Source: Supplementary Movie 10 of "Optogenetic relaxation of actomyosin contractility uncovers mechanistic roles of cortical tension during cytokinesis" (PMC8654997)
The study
The authors built a blue-light tool meant to lower actomyosin contractility locally. Light makes SspB-mScarlet-I-MYPT169, which carries the phosphatase (PP1c)-binding part of MYPT1, bind a plasma-membrane anchor, Stargazin-mEGFP-iLID. It is designed to bring endogenous PP1c to the membrane, to dephosphorylate myosin light chains there. They use it to study cortical tension in cytokinesis.

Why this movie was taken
Other experiments lit both poles of dividing cells; here only one pole is lit. One MDCK (dog kidney) cell expressing both constructs is filmed by confocal microscopy in a single panel. Grey is, as far as the paper indicates, SspB-mScarlet-I-MYPT169. The cyan circle and "Blue light" label mark the illuminated spot, whose position was corrected by hand about every 2 min; a magenta arrow is an author annotation. By the methods, illumination began just after the onset of chromosome segregation and was repeated every 3.11 s, with images every 15.54 s. The printed clock (min:s) runs from 00:00 to 19:56. Scale bar 10 µm.

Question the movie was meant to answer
What happens to the cell's shape and division when only one pole is illuminated?

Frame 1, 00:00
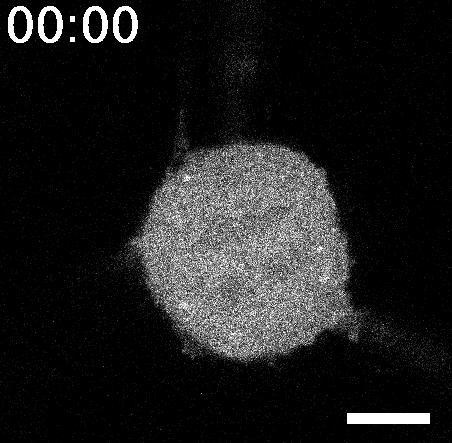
This MDCK cell has just begun to separate its chromosomes, while still rounded up under a tense actomyosin cortex. Myosin II, active when its light chains are phosphorylated, pulls on cortical actin beneath the membrane. In anaphase, spindle signals concentrate RhoA and myosin at the equator to build the contractile ring, while the polar cortex keeps some tension of its own. The two poles must roughly balance, because each pressurises the shared cytoplasm and resists the ring's ingression; when pressure differs between the halves, the furrow is destabilised (PMC8065111). OptoMYPT should disturb that balance: light would recruit MYPT169, with endogenous PP1c, to the membrane at one pole, dephosphorylate myosin there and soften that cortex. Whether the softened pole then bulges, and whether the furrow still closes properly, is the test.

For now the cell looks unperturbed. It is nearly round, about 25 µm across, with no furrow, and thin tapering processes, probably retraction fibres left from its spread interphase shape, still run outward from its edge. SspB-mScarlet-I-MYPT169 fills the cytoplasm without a bright rim, as expected if it has not yet bound the Stargazin-iLID anchor, and no illumination mark is shown. Two faint parallel bands about 7–8 µm apart exclude the probe and are most likely the separating chromosome masses, which places the cell in early anaphase.

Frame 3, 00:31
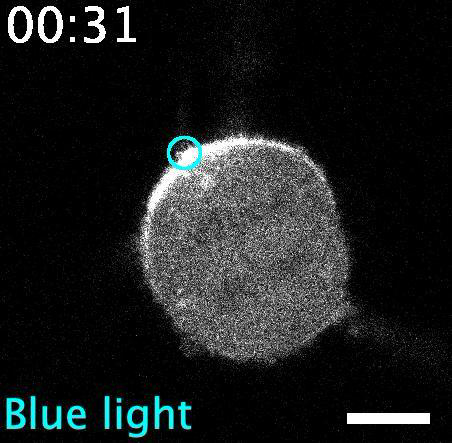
The cell has moved its MYPT169 probe onto the membrane of the lit pole, so the tool is engaged before any mechanical response appears. Blue light opens iLID on the Stargazin anchor, and SspB-mScarlet-I-MYPT169 binds it: by 00:15 a bright rim peaks at the illuminated spot, and by 00:31 it is stronger and reaches further down both flanks, while the opposite pole stays without a clear rim. The whole cytoplasm dims, consistent with a fast-diffusing soluble pool being drained by local capture, though some bleaching is possible.

The rim extends over 10 µm from the spot within 15 s, probably too far for membrane diffusion of activated anchors alone, so scattered light likely contributes. A small patch just inside the lit pole may be anchor on internal membranes.

The cell stays round, with no bulge or furrow. Recruited PP1c would still have to dephosphorylate myosin before the cortex could relax, and neither step is shown here.

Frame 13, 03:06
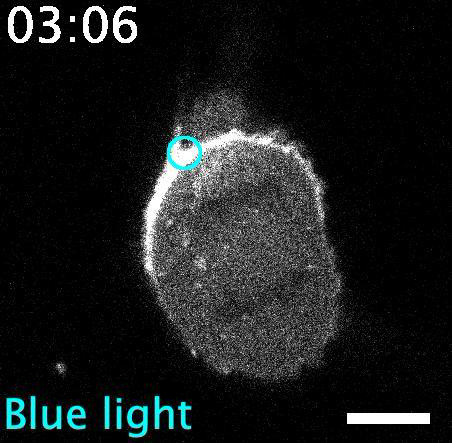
The cell carries on through anaphase and starts to elongate, with the first sign of furrowing. Two dark bands, the separating chromosome masses that exclude the MYPT169 probe, move apart from about 8 to 12 µm. The cell lengthens by about 2–3 µm along this axis while its flank on one side draws inward between the masses, as expected if equatorial myosin is beginning to contract.

The MYPT169 rim strengthens but largely ends near the equator, so recruitment remains confined mainly to the lit half. From about 01:48 the lit surface becomes ruffled, and from about 02:35 a dim dome extends beyond it. This may be an out-of-focus bleb or lamella where the cortex has weakened. Relaxation is not yet established: the unlit pole also roughens, and in this plane it advances more than the lit one, so ordinary anaphase elongation could explain the shape change.

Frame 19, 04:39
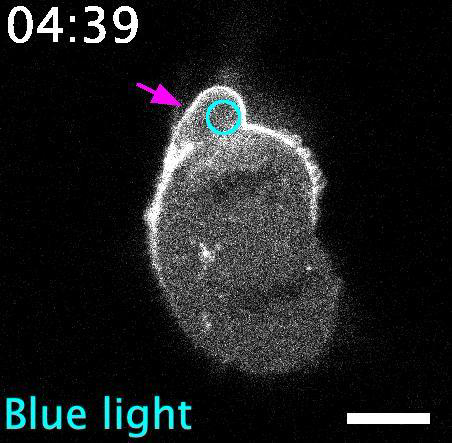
The cell pushes a large bleb out of its lit pole, the first clear sign that this cortex is yielding. The earlier dim dome was probably this protrusion out of focus: by 03:37 an angular compartment beside a retraction fibre comes into view there, and by 04:24 it has become a smooth, rounded lobe, about 5 µm tall at 04:39. The MYPT169 rim now runs around the lobe and no longer crosses most of its base, so the lobe is open to the cytoplasm. Pressure from the still-contractile cortex elsewhere probably drives cytoplasm through the weakened region.

The spot was moved onto this protrusion by 03:53, after it had already formed, so the spot's position there is not evidence that light placed it. The pole had, however, carried MYPT169 for over three minutes. Anaphase poles also bleb naturally (PMC8065111), and in the same paper's control movie a cell whose probe lacks MYPT169 blebs at its lit poles too, though later and at first with smaller blebs. Myosin phosphorylation is not shown.

The chromosome masses separate to about 14 µm, and the furrow deepens on one flank while the other stays smooth. The unlit pole no longer advances, making symmetric elongation a poorer explanation.

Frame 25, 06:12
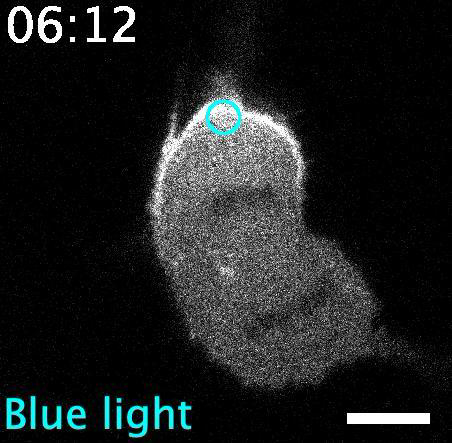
The cell pulls its bleb back in while the pole is still lit, so the softened cortex yielded only transiently. From about 05:10 the lobe shrinks steadily and crumples into thick, MYPT169-rich folds. In other blebbing cells, actin and myosin reassemble under the bare membrane and retract it. Something similar probably happens here, although local PP1c recruitment should oppose it.

The redistribution now favours the unlit half: the lit half narrows, the unlit half broadens by about 3–4 µm on the furrowed side, and both chromosome masses shift roughly 2 µm toward it, still about 15 µm apart. Cytoplasm is probably being squeezed that way, though a single plane cannot prove volume transfer. The notch deepens partly because the unlit half bulges beyond it; the opposite flank remains unfurrowed.

Between 05:57 and 06:12 the rim abruptly thins and smooths, the cytoplasm brightens and retraction fibres appear. A refocus or illumination pause, with some probe release, is likelier than sudden cortical remodelling.

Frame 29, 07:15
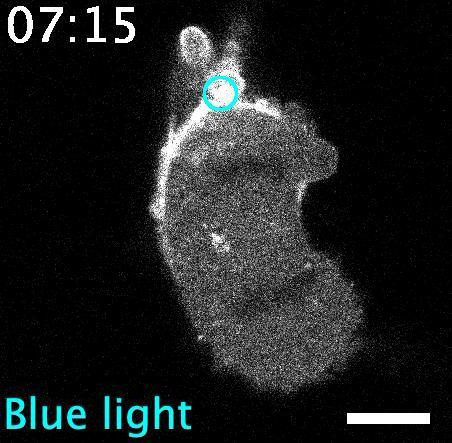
The lit half is blebbing again, so its earlier retraction was not a lasting recovery. After small buds come and go along the furrow-side flank, a rounded lobe about 4 µm high breaks out there between 06:59 and 07:15, and cytoplasm fills it where the MYPT169 rim is interrupted. Its own membrane carries little probe, perhaps because it is newly exposed and farther from the spot, so local cortical tearing or detachment may add to myosin relaxation. A rimmed body beyond the pole is probably another bleb, joined to the cell outside this plane.

The redistribution reverses: both chromosome masses move toward the lit pole, the nearer by about 3–4 µm and the other by about 2 µm, while the unlit bulge draws in by nearly 2 µm. Pressure from that still-contractile half probably drives cytoplasm back toward the weaker side. The equator is still about 17 µm wide, so the deeper notch mostly reflects the new bleb rather than ring closure. The rim's recovery after 06:12 fits a brief lapse in recruitment or focus.

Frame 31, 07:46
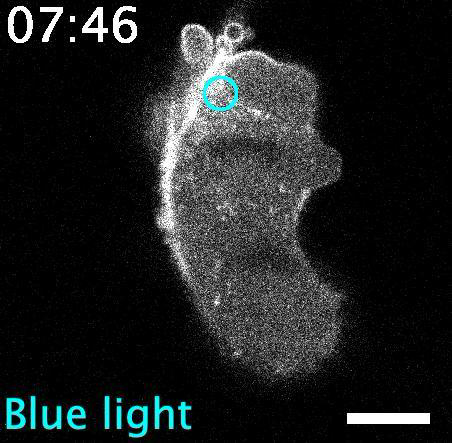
The lit pole gives way again, more broadly than before, and the cell's contents surge toward it. A lobe about 12 µm wide rises roughly 6 µm beyond the former polar edge, nearly all of it by 07:30. The earlier bleb beside the furrow persists. The bright rim at the pole breaks into a short MYPT169-rich line across the lobe's base. Because the probe sits on membrane, this is probably a leftover fold rather than bare actin cortex. The lobe's front carries only a thin rim, consistent with unfolding, diluted membrane.

The cell interior moves as expected for pressure-driven flow. The lit-side chromosome mass shifts nearly 3 µm poleward and then stops. The fainter unlit-side mass shifts about 5 µm, bringing them to roughly 13 µm apart, while bright cytoplasmic specks move the same way. The unlit half shrinks by 2–3 µm at its tip and furrow-side bulge, probably because its contractile cortex empties into the weaker side. The equator barely narrows, so ring closure is not driving this surge.

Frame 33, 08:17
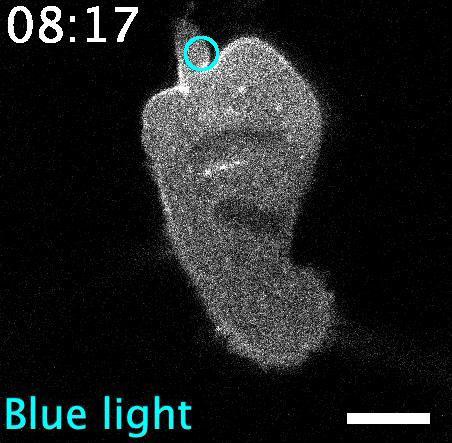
The lit half keeps gaining at the unlit half's expense, and both chromosome masses now lie on the lit side of the constriction. The unlit-side mass moves about 2–3 µm toward the lit pole by 08:01 and as much again by 08:17, while the other moves only about 1 µm, leaving them roughly 9–10 µm apart. Probably cytoplasm flowing from the contractile half carries the nearer mass; spindle shortening or tilt is possible. Furrow-side blebs merge into a smooth expansion, and the notch now sits beyond both masses, so the visible constriction no longer marks the spindle midzone.

By 08:17 the MYPT169 rim thins, the cytoplasm brightens and retraction fibres sharpen, much as at 06:12 about two minutes earlier. That spacing suggests pauses for repositioning, with probe release and refocusing, so part of the shape change may reflect a new plane. The lobe on the unfurrowed flank matches earlier haze there. The bright line between the masses is unidentified, perhaps folded or internal membrane.

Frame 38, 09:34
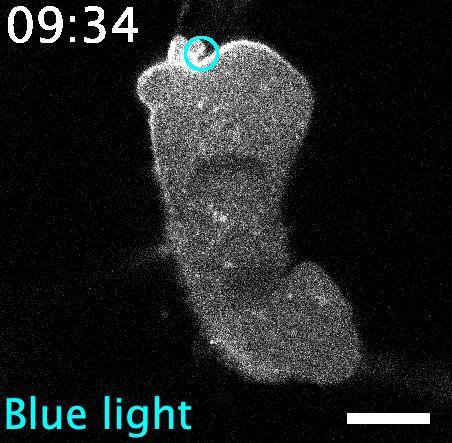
The cell reverses again, sending contents back into the unlit half, so the lit half's gain was not a steady net transfer. Little moves until about 09:03. Small buds on the unlit half's furrow-side flank then grow into a smooth lobe reaching about 3 µm farther out by 09:34, while the lit half narrows by 2–3 µm. The unlit-side chromosome mass travels about 8 µm, mostly after 09:03, and the lit-side mass about 3 µm, restoring their separation to roughly 14 µm. The bright line between them breaks into specks carried the same way, consistent with bulk flow.

The unlit cortex probably yielded locally while the lit half squeezed, despite MYPT169 returning to its rim from 08:32 and strengthening. Recruitment therefore does not simply dictate flow direction; in other dividing cells, imbalanced polar contractility produces similar oscillations. The lit-side shoulder also shrinks to a small bleb.

The constriction lies nearer the midzone again, with about 14 µm of width remaining between the masses, so the ring is far from closed.

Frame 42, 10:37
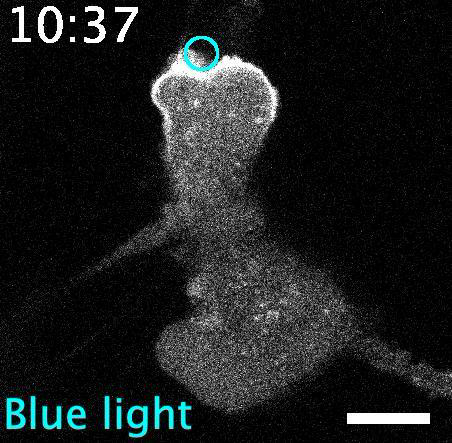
The cell's lit half shrinks steadily in this plane, while the first part of the flow into the unlit half is real. The lit-side chromosome mass moves about 4 µm toward the neck by 09:50, and the other moves about 3 µm deeper into the unlit half, so contents are still being carried that way. From then on the lit half's head narrows from about 20 to 15–16 µm and its neck to roughly 8–9 µm, while the unlit half broadens and extends about 3–4 µm. Yet the unlit half's total probe signal no longer rises as the lit half's falls by about a fifth. Thick processes appear as the neck blurs and both masses become indistinct, so the plane has probably come to lie nearer the substrate, where narrowing is exaggerated and transfer cannot be proven.

The brighter MYPT169 rim probably partly reflects membrane folding as that surface shrinks, and the retreating pole leaves much of the spot outside the cell. Recruitment alone therefore does not predict expansion. Neck contraction could be squeezing cytoplasm out; a smaller, more curved lobe also needs less tension to empty into a larger one.

Between 10:21 and 10:37 the unlit half throws out a lobe about 6 µm from its previously unfurrowed flank, where no MYPT169 rim is visible, so its pressurised cortex probably failed locally without optogenetic relaxation.

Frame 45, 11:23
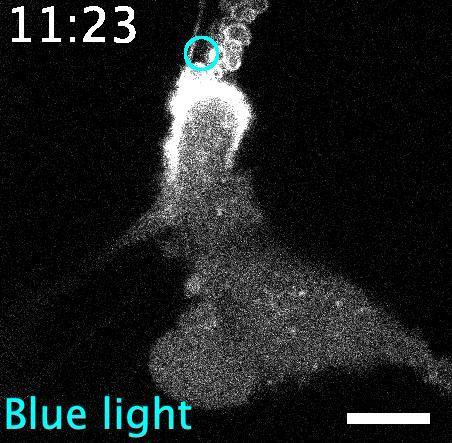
The lit half keeps narrowing in this plane despite intense recruitment, but where its volume goes is not shown. Its head narrows steadily from about 15 to 10 µm and its pole retreats nearly 3 µm, leaving a column almost as slim as the neck, which itself stays about 8–9 µm wide. Shrinkage of the lobe, rather than ring closure, therefore accounts for the change in outline. Residual myosin may be contracting it, its curvature may be draining it passively, or it may be lifting out of a plane that still holds the substrate-level processes. The unlit half spreads toward its thick process but gains little total probe signal, which argues against simple transfer of most of the contents.

The MYPT169 band thickens to about 2–3 µm and reaches farther down both flanks, probably because surplus membrane crumples as the lobe deflates, adding to continued recruitment.

With the pole gone from the spot, light falls mainly on a process beyond it. By 11:23 this resolves into a chain of MYPT169-rimmed beads about 2–3 µm wide, either blebs or pearled membrane left by retraction.

The unlit half's outer lobe, on its previously unfurrowed flank, becomes rounder and more distinct. The chromosomes remain unresolved, so where they are is still open.

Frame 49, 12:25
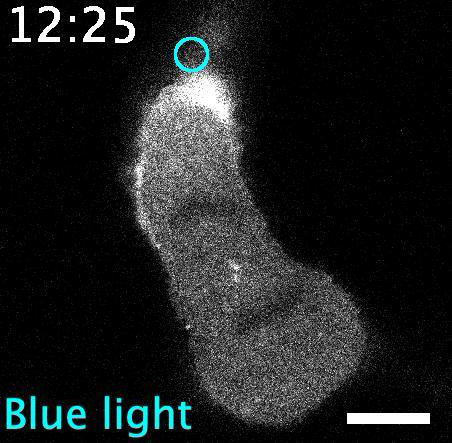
The cell is still dividing with both chromosome masses properly separated, and its equator remains wide open. When the plane shifts at 12:25, probably on refocusing farther from the substrate, two dark bands reappear about 15 µm apart on either side of a roughly 12–13 µm waist. Much of the slimness seen in the preceding minutes therefore belonged to a low plane full of processes and folds, not to the cell's full depth. Real asymmetry remains, with the lit half about 12 µm wide and the unlit half about 20 µm. The ring indents mainly one flank.

Until 12:10 the low plane changed slowly: the MYPT169 cap shortened, small blebs formed beneath it, and a dim cleft widened at the waist. That cleft may be furrowing from the substrate side or the cell arching out of focus. Arching is at least as plausible, because in single HeLa cells adhesion to the substrate makes the underside of the furrow ingress less, not more, in early and mid anaphase (PMC4949487).

At 12:25 the MYPT169 rim shrinks to a polar patch and thin flank line while the cytoplasm brightens. The spot is repositioned in this same frame, so a brief pause in illumination with some probe release fits.

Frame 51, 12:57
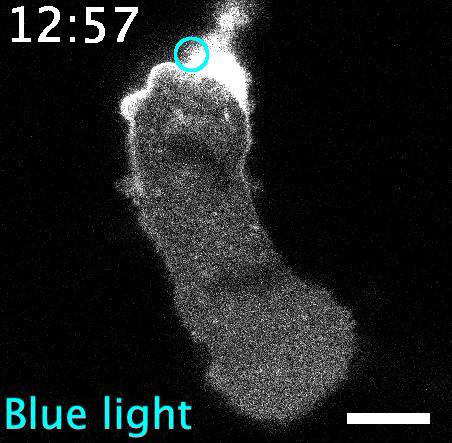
The cell reverses again: contents flow back into the lit half as MYPT169 recruitment resumes. Both chromosome masses travel toward the lit pole, the nearer by about 6 µm and the farther by about 4 µm, in two similar steps. The unlit half narrows by 1–2 µm, while the lit half widens from about 12 to 14 µm. The contractile unlit cortex is probably pushing cytoplasm toward a weaker pole. The masses end nearly 16 µm apart, only about 1 µm more than before, so spindle elongation or stretching by flow contributes little and the movement is mainly bulk transport.

The lit pole yields locally. A small bud appears on its shoulder by 12:41, then a cytoplasm-filled lobe about 3 µm wide rises beside it by 12:57. The polar MYPT169 cap thickens, a rim returns along both flanks and the lit-side cytoplasm dims, consistent with renewed probe capture after a pause. Slight refocusing may affect the first step, but the second continues in a similar plane.

The waist stays about 12 µm wide, so redistribution is outpacing ring closure.

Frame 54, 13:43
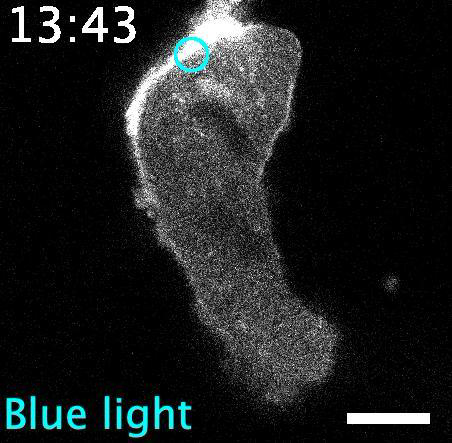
The cell keeps transferring contents into its lit half, and the lit pole now gives way on the flank opposite the earlier shoulder lobe. That lobe flattens into a smooth rounded pole by 13:12. Two buds then break out where a thick MYPT169 band lay, and by 13:43 they have merged into a lobe reaching about 6 µm outward, filled with cytoplasm under a thin rim. The band was probably folded membrane, unfurling as the softened cortex yielded.

The unlit half shrinks steadily, narrowing from about 18 to 14 µm, with its tip retreating about 2 µm, while the lit half widens to about 19 µm. Pressure from the unlit cortex probably drives this, although its blurred end at 13:43 suggests some leaves the plane. The lit-side chromosome mass moves about 4–5 µm toward the new lobe and tilts; the fainter unlit-side mass appears to follow by about 6 µm into the waist.

The waist remains over 10 µm wide, so the ring still does not separate the two halves.

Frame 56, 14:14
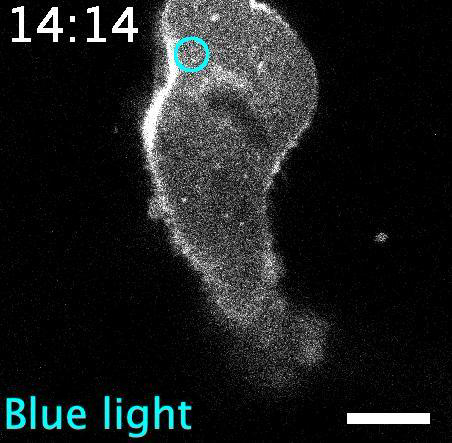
The lit pole bursts outward for a second time in this surge, and the cell's contents keep draining into it, now including the unlit-side chromosome mass. At 13:59 the earlier lobe rounds outward while a dim lobe appears beyond the neighbouring MYPT169 band. By 14:14 the band is broken there and cytoplasm fills an opening roughly 10 µm wide, with the new pole beyond the field of view. The band probably marked folded membrane and the lobe's base; as before, part of the lobe may have grown out of focus.

The unlit half fades from this plane and its sharp part narrows to a tapering stub, consistent with its contractile cortex emptying it, though lifting or tilting would exaggerate the loss. The unlit-side mass, a fainter dark patch, moves about 4 µm farther through the waist, while the lit-side mass moves only about 2–3 µm, mostly sideways. They are now about 10 µm apart, down from 13 µm, and both lie on the lit side of the taper. Flow is probably sweeping the second set of chromosomes into the wrong half, at least for now.

The spot now overlies cytoplasm beside a flank that still holds strong MYPT169, while the expanding side carries only a thin rim. The waist narrows slightly to about 11 µm, still open.

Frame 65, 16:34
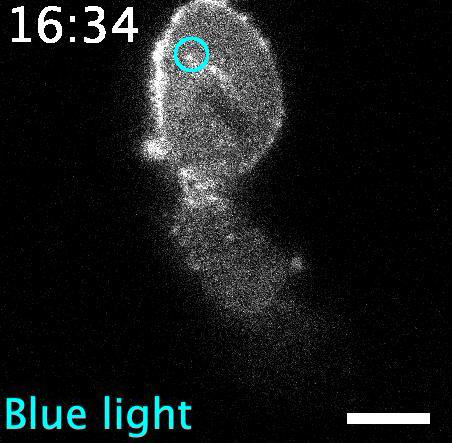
The cell first finishes emptying into its lit half, then narrows sharply between the two halves. By 15:32 the lit half has rounded out to about 21 µm across, filling the earlier notch, while the unlit half tapers and fades into haze. The lit half then shrinks to about 16 µm by 16:34, mostly after 15:47, and part of the unlit half becomes visible again, so some contents are probably flowing back. Refocusing could exaggerate this.

The neck narrows from about 8 µm at 15:32 to about 5 µm by 15:47 and then holds that width, while shifting several micrometres toward the lit half and becoming indented on both flanks. This is the best sign yet of real ring closure, although the neck is blurred and its texture suggests crumpled, MYPT169-rich membrane. The flank's MYPT169 band condenses into a 3 µm knob by 15:47, probably folded membrane or a retracting bleb.

The lit-side chromosome mass stays nearly fixed. The fainter mass comes within about 8 µm of it by 14:30–14:45, still inside the lit half, and then fades into a broad dim zone. The neck later forms close to where it was last seen, so whether that mass slipped back beforehand or has been caught on the wrong side remains open.

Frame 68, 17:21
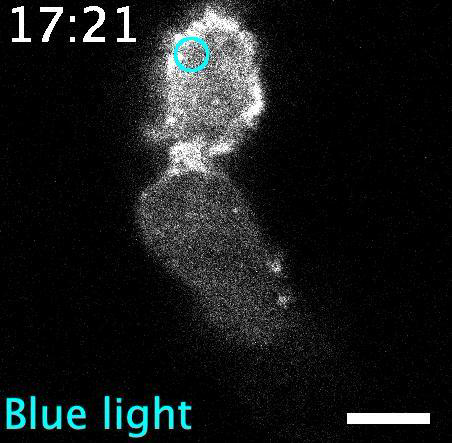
The cell now reverses its flow through the neck, emptying the lit half into the unlit one, which supports the return flow suspected at 16:34. In steady steps the lit half narrows from about 16 to 11–12 µm. Just beyond the neck, the unlit half swells from about 7 to 13 µm across, with a smooth outline, and its visible end reaches a few µm farther. A focal shift may exaggerate this, but the paired changes suggest cytoplasm is still passing, so the neck is probably not sealed.

The neck shortens and moves about 3–4 µm toward the lit pole but stays about 5 µm wide, so closure appears to have stalled, in this plane at least. Its MYPT169 signal brightens, probably because membrane is packed there. The rim on the flank away from the spot also thickens, as expected if a deflating surface crumples, with continued recruitment contributing. Residual contractility or the smaller lobe's curvature could drive emptying despite PP1c recruitment.

The lit-side chromosome mass fades after 16:50, perhaps by leaving the plane. A faint, broad dark zone lies in the unlit half about 10 µm beyond the neck from 16:50 and could be the other mass, but its contrast is too weak to identify, so partition remains unproven.

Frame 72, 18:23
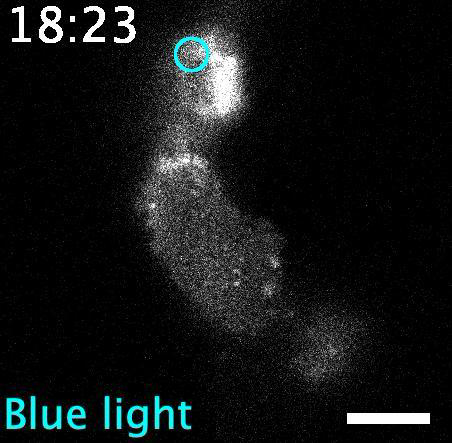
The cell keeps emptying its lit half, and the contents apparently move deeper into the unlit half rather than collecting beside the neck. The lit half shrinks steadily from about 11 to 8 µm across as its interior fades and MYPT169 gathers on the flank away from the spot, forming a solid 3–4 µm-wide mass by 18:23. This is probably surplus membrane crumpling as the lobe deflates, with recruitment adding signal, although tilting out of the plane could exaggerate the collapse.

The unlit half narrows next to the neck from about 13 to 10 µm, while its furrow-side flank pushes out a smooth lobe and a blurred body appears beyond its far end from 18:07. That body may be a bleb or part of the same half at another height.

The neck fades to haze, so it has probably left focus; neither sealing nor abscission is shown. A MYPT169-rich cap persists on the unlit side, perhaps folded or ring-compacted membrane. Chromosome partition remains unresolved.

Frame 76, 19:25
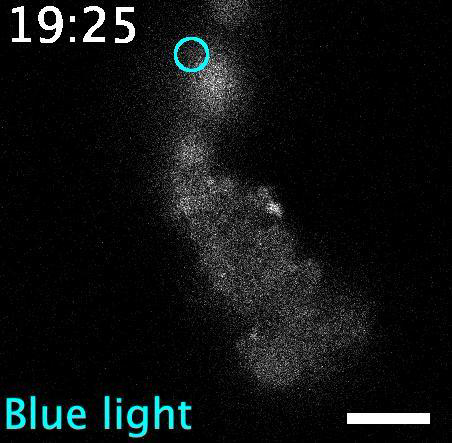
The unlit half now holds nearly all the in-focus contents and keeps reshaping, extending away from the neck. The blurred body at its far end fills in and is continuous with the cell by 19:25, with a rounded lobe sharpening after 19:09. It was therefore probably part of the same half at another height, and some apparent growth is refocusing. Beside the neck this half tapers to a column about 5 µm wide, while its furrow-side shoulder broadens toward the neck. A MYPT169-rich patch on that flank, probably folded membrane, shifts about 6 µm the same way. Cortical flow toward the furrow could carry it, but so could lobe remodelling.

The lit half blurs and dims from 18:38, as does the cap at the neck. Defocus probably dominates, although the spot now lies mostly beside the visible lobe, so reduced recruitment may add to it. A faint body beyond the lit pole is unidentified.

The blurred neck and unseen chromosomes leave ring closure and partition undecided.

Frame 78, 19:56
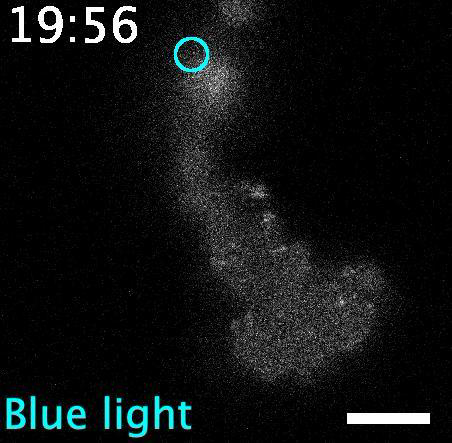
The unlit half keeps packing its contents into its far end. Next to the neck its body narrows from about 12 to 8 µm, while the far end fills out to roughly 18 µm across and a rounded lobe sharpens on the furrow side. Cytoplasm is probably being pushed there by the contracting body, though refocusing onto that end contributes. Surface features on both flanks shift about 2–3 µm toward the neck. The dimming MYPT169 patch on the furrow-side flank joins this shift, leaving a second patch behind it. Cortical flow toward the furrow fits, but so does the half tilting as a whole.

The lit half stays a dim haze beside the spot, joined to the rest by more haze.

The movie thus ends without resolved daughters, visible chromosome masses or a proven seal. One-pole recruitment was accompanied by lit-pole blebbing and repeated back-and-forth flow, not steady expansion. Without an unlit control or a myosin readout here, the cause remains inferred.

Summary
A dividing cell balances contractility at its two poles while an equatorial actomyosin ring closes. OptoMYPT is designed to upset that balance by bringing PP1c to one pole to dephosphorylate myosin light chains. The round cell at 00:00, already in early anaphase, acquired a MYPT169 rim at the lit pole by 00:15 and began furrowing mainly on one flank by 03:06. The lit pole blebbed by 04:24, retracted by 06:12, and blebbed again from 06:59 to 07:46. Contents then sloshed between the halves, carrying the chromosome masses: toward the lit half until 08:17, the unlit half from about 09:03, and the lit half again from 12:25 to about 15:32. In that last surge both masses came to lie in the lit half, about 8–10 µm apart (14:14–14:45). Internal pressure from the more contractile cortex probably drove these flows. The neck narrowed to about 5 µm by 15:47 and then stayed there while the lit half shrank again. Changing focal plane exaggerated some shapes, notably between about 10:06 and 12:10 and after 18:38. No sealed daughters were resolved.

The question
The movie answers this partly. Lighting one pole was followed by blebbing there and an unstable, asymmetric shape, with contents repeatedly exchanged between the halves rather than one lasting expansion. The furrow started, stayed largely one-sided, and left a waist of about 11–13 µm from 12:25 to 14:14. Whether division completed, and whether each half kept one set of chromosomes, is not shown.

The companion movie (Supplementary Movie 9) helps judge cause. A cell with the probe lacking MYPT169, lit at both poles, also shows polar blebs, thick bright caps and a one-sided furrow, with what the authors call slight oscillation. None of these signs alone therefore proves myosin relaxation. Its halves do not swing nearly as far as here, and a MYPT169 cell lit at both poles had rounded into two similar daughters by 09:19. An effect of one-sided relaxation is thus plausible, but these are single cells without a myosin readout. The spot was also moved only at 03:53, 06:28, 08:17 and 12:25, so it often lay off the pole.

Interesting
First, the flow reversed several times within minutes, shown most securely by the chromosome masses. This fits the view that unequal pressure between the halves destabilises the furrow (PMC8065111), perhaps with emptied cortex regaining tension. I am fairly confident of reversals, less of a regular period. Volume imaging with a myosin reporter, with and without light, would test it.

Second, the strongest MYPT169 signal often accompanied shrinkage (10:37–11:23, 17:21–18:23), while new lobes carried thin rims. Membrane folding and unfolding may set apparent probe density, so brightness may not report relaxation; the bright caps in the control cell support this. I am moderately sure; normalising to the Stargazin-mEGFP anchor and staining phosphorylated myosin light chain would test it.

Third, the unlit half also pushed out lobes (09:34, 10:37) where no MYPT169 rim was visible. Softening one pole may overload the other cortex, but ordinary anaphase blebbing or defocus could explain this; the unlit cell in the companion movie shows only small edge blebs. I am unsure; comparing unlit-half blebbing in many lit and control cells, with an actin marker, would help.

